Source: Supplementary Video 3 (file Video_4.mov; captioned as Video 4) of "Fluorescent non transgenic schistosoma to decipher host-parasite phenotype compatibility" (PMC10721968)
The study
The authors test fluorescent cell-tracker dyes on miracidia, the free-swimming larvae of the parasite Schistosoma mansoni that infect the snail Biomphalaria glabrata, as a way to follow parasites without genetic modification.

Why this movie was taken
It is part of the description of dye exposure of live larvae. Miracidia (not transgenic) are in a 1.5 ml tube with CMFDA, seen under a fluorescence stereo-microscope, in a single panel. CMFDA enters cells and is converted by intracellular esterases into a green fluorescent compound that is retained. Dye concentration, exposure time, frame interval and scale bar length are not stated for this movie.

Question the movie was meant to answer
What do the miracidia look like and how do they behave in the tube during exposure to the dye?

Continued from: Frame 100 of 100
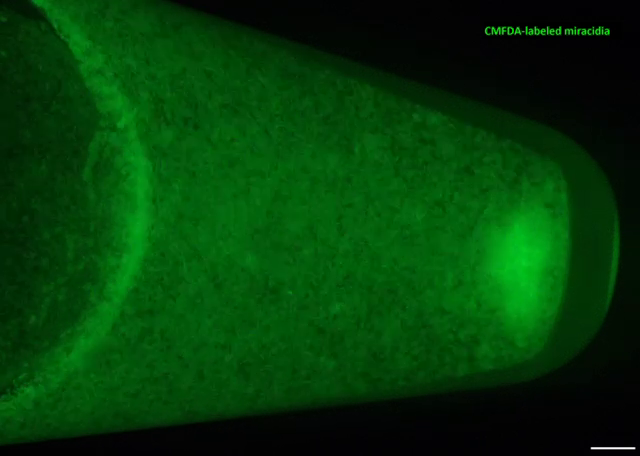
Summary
Miracidia swim by beating the cilia on their epidermal plates, powered by stored glycogen. CMFDA enters their cells, esterases unmask its fluorescence, and thiol binding traps the product. Times are frame numbers only, because the interval is not stated.

From frame 1, the larvae appear to fill the liquid so densely that few can be resolved. Throughout frames 1–100, the fluorescent mottling between meniscus and tip was replaced within two or three frames without a shared direction, faster than the faint texture of the plastic wall, which fits independent swimming. One small, sharp object, probably a larva, could be followed. It turned toward the meniscus over about frames 12–36, stayed at its edge until about frame 42, moved along it until about frame 61, and then swam through the open liquid toward the tip over frames 62–100. Fine threads sharpened throughout the tube at frames 32, 61 and 92, a regularity that points to compression, not bursts of activity. Two mid-liquid spots stayed in place while varying in sharpness, so they were probably not swimming larvae. The meniscus band and tip patch changed outline but essentially kept their positions, and mid-liquid fluorescence did not rise. No net migration or further dye conversion was detectable.

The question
The movie answers this partly. During exposure, the miracidia look like a dense, fluorescent suspension with a brighter meniscus and an intense patch near the tip (frames 1, 27, 51, 74 and 100). They probably keep swimming on separate headings: the texture turns over without bulk drift, and one object reaches the meniscus, follows it and leaves it again (frames 12–100) while the texture around it in the open liquid does not move with it. The object is faint in some frames, so its identity throughout rests partly on its smooth path, and debris in a circulating current could explain it. The movie does not show the fraction labelled or swimming, signal per larva, or speed. With no unstained larvae or earlier time point, it cannot show when labelling occurred or whether the dye alters behaviour.

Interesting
1. The probable larva stops at the meniscus, moves along its edge and then turns back into the liquid (about frames 37–67). S. mansoni miracidia are known to change direction at obstacles (PMC4931419), and larvae that linger at the surface could build up the bright band there. Confidence is moderate for the path and low for the cause of the band, because a curved liquid edge also brightens optically. Imaging dye alone and killed, labelled larvae, then changing light direction and tube orientation, would test this.

2. The tip patch keeps its place while its outline differs between frames 1, 74 and 100. It could be a cluster exchanging larvae with the liquid, settled larvae, or debris or concentrated light. Confidence is low. Sampling the tip for viability and imaging it at higher magnification would separate these.

3. Stationary mid-liquid spots persist throughout beside an object that moves over frames 12–100. Larvae may differ in motility, perhaps through age, energy reserves or dye toxicity. Confidence is very low, since the spots may be debris or marks on the plastic. Tracking diluted larvae with and without CMFDA, alongside a viability stain, would test it.

